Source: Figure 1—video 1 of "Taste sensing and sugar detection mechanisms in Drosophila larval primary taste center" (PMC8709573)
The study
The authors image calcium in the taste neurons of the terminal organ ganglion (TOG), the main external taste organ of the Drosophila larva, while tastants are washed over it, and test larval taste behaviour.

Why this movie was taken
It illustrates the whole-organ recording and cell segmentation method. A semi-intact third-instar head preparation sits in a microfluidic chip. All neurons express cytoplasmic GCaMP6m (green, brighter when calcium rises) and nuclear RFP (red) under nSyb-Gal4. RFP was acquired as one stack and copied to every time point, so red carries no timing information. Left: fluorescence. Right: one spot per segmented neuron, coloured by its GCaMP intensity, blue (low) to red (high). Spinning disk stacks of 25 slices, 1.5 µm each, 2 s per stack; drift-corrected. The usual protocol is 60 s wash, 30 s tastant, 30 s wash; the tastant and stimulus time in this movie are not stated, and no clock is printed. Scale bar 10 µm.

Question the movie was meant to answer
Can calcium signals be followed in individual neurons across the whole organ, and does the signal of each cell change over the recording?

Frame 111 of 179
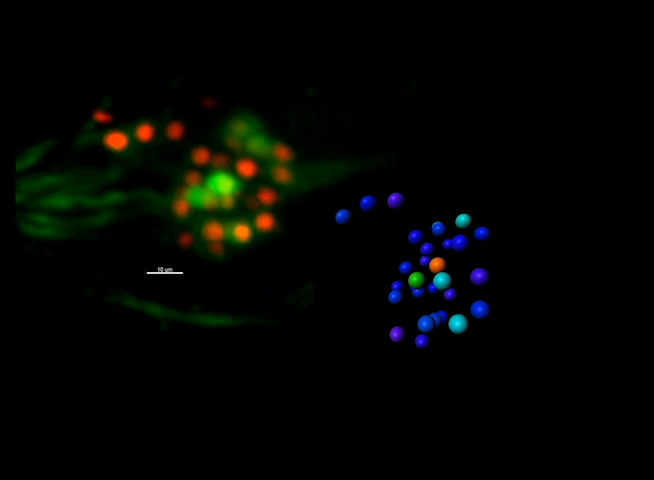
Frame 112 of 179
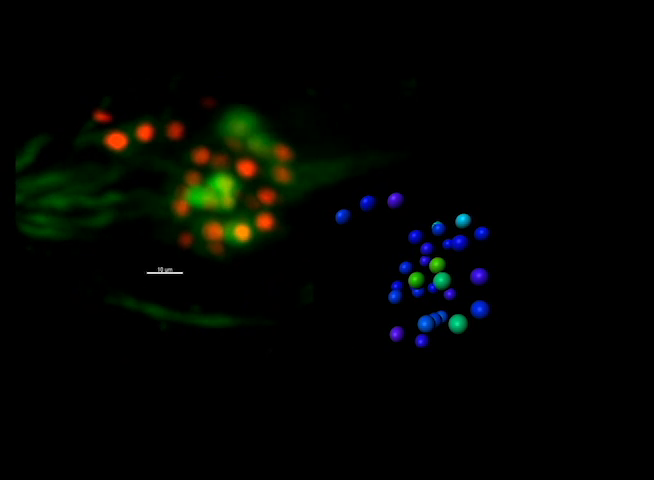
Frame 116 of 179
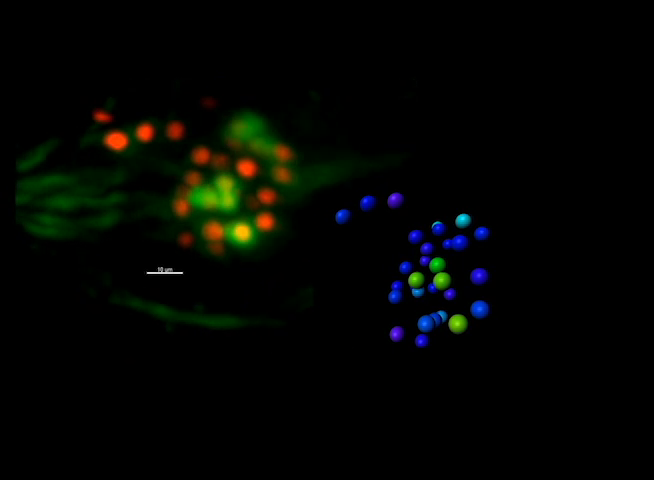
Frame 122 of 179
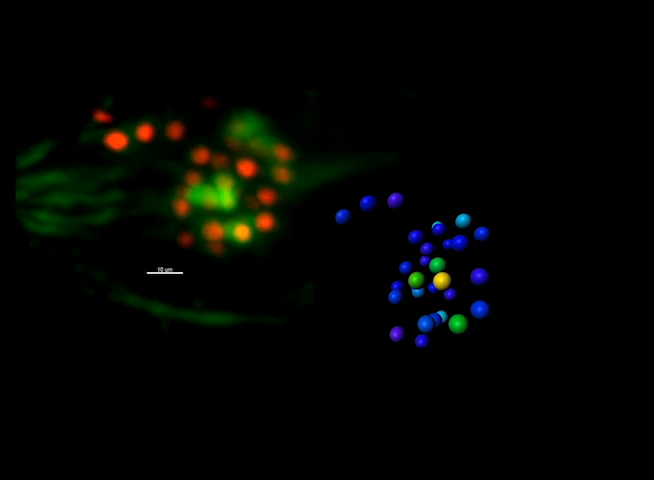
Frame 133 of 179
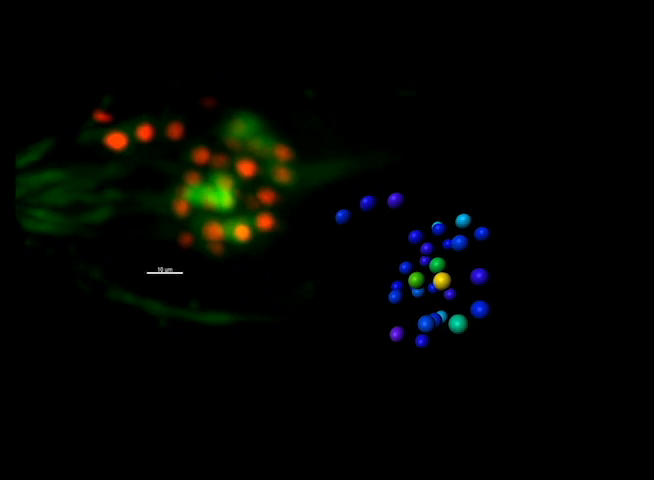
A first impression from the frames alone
Two adjacent neurons exchange high calcium, with a brief joint rise before the switch. Seen: both readings rise slightly at frames 106-110. At 112 the brightest neuron falls in one stack while the cell beside it climbs to become the leader by 121. At 149 the brightest neuron returns in one stack, and its neighbour falls back over about six stacks. Known: neighbouring Drosophila sensory neurons can inhibit each other electrically within a sensillum, and some tastants suppress taste neurons directly. Inference: the reciprocity could be direct tastant suppression, lateral (ephaptic) inhibition, or loss of firing in an over-depolarized neuron after the initial rise. Main rival: the combined signal stays roughly constant, as expected if one bright soma were handed between two spots by tilt. The stacks give separate somata and in-plane shifts of under about 1 µm at both switches, and the bright neighbour stays in place, so simple sliding is unlikely.

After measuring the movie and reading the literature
Neighbouring larval taste neurons swap calcium during citric acid
In one recording of a fly larva's taste organ, one bright neuron loses about half its calcium reading for about 25 seconds while a cell beside it lights up, very probably during a citric acid wash, a kind of paired response the source paper already plots and discusses.

What cannot be settled comes first. There is one event in one movie, the depth of the cells was not tracked, and no silencing, plain-wash or calcium-insensitive control is available. The mechanism is therefore untested.

The reciprocal readings are real. In 60 stacks, 1 of 28 spots falls strongly and 2 of 28 rise strongly. The brightest neuron, A, drops from 0.90 to 0.62 of the colour scale in one stack at frame 112, stays near 0.4-0.5, and returns from frame 149. Its neighbour B climbs from 0.26 to 0.85 and decays slowly. The claimed joint rise is only half right: B begins first, but A's small rise is within its baseline wander.

Movement needs care. The organ does shift during the exchange, by up to about 6 pixels at frames 115-118 and 2 pixels at the return, and a peak finder never separated A and B in the same stack (0 of 12). Static red nuclei leak into displayed green, which makes displacement tests look too good. Still, the first drop came with no measured shift, baseline shifts of 2 pixels or more (7 steps) changed A by at most 0.08, and about 8 pixels would be needed to dim A as seen. The bright peak jumps about 15 pixels while D stays within about 1 pixel; in the real jump at frame 134, D moves as well. The A+B reading is not conserved and the two cells recover at different speeds. I put a physiological exchange at about 80%.

The tastant is very probably 100 mM citric acid. Figure 2A has the same layout, its coloured dots match B and D, and its traces share the delay and the notch at frame 134. That figure marks B and D as activated and leaves A's fall unmarked.

The source paper already reports this kind of event: citric acid raises CDL1 while adjacent CDL2 falls, shown for three organs in Figure 3A and two trace pairs in its supplement, one with a brief rise first; its Discussion suggests something like ephaptic signalling. A may be CDL2, but B responds too strongly to be CDL1, and identities could not be fixed.

Direct suppression and lateral inhibition both fit. CDL2 also falls to sucrose and low salt, where no CDL1 response is plotted, which favours the first; B leading A favours the second. Ephaptic inhibition in adult taste neurons is already known. What remains new is one unlabelled fall in one recording.

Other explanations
1. Direct suppression of A by citric acid, no interaction: about 40%. For: the paper's CDL2 also falls to sucrose and 100 mM NaCl, with no CDL1 response plotted. Against: nothing measured here.
2. Lateral (ephaptic or sensillum-potential) inhibition of A: about 30%. For: B adjacent, B leads by one or two stacks, A returns when B is near 0.4. Against: adjacent somata need not share a sensillum; non-adjacent D rises too; one event.
3. Movement or tilt handing one soma between two spots: about 15%. For: movement at 115-120 and 148-150, no double peak, no depth data. Against: the tests above.
4. Loss of firing in an over-depolarised A: about 8%. Against: no rise of A beyond noise; calcium would be expected to stay high (general knowledge).
5. Acid quenching of GCaMP: about 4%. Against: 1 of 28 spots falls strongly; B and C do not dim at onset.
Remaining 3%: other.

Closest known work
Nearest: PMC8709573 (source, opened): same organ, same activation-deactivation in adjacent neurons to citric acid, same ephaptic suggestion. Left as new: only A's unlabelled fall in this recording and a possible different pairing.
PMC11286260 (passages opened): reports that adult labellar taste neurons show asymmetric ephaptic inhibition (citing Lee et al. 2023, not found in search 32); adult sweet/bitter cells, not larva or acid.
PMC4753250 (passages opened): denatonium suppresses the sucrose response within larval C7; no adjacent-cell exchange.
PMC6451019 (abstract only): ephaptic inhibition between adult olfactory neurons.

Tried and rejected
Gaussian-fit positions hit their bounds and were dropped. Whole-ganglion phase correlation gave 2-4 px during 115-148 but is biased by the brightness exchange. Masked registration against frame 111 hit its 6 px limit; it was redone stack to stack with a 12 px limit and a recovered control shift. My first statement that nothing shifted at the return switch is withdrawn: pooled registration gives 2 px. My claim of two bodies throughout is weakened by the peak finder. Matching to the Figure 3B map was ambiguous. Figure 2A was read by eye, not digitised. Six searches found nothing closer than the source.

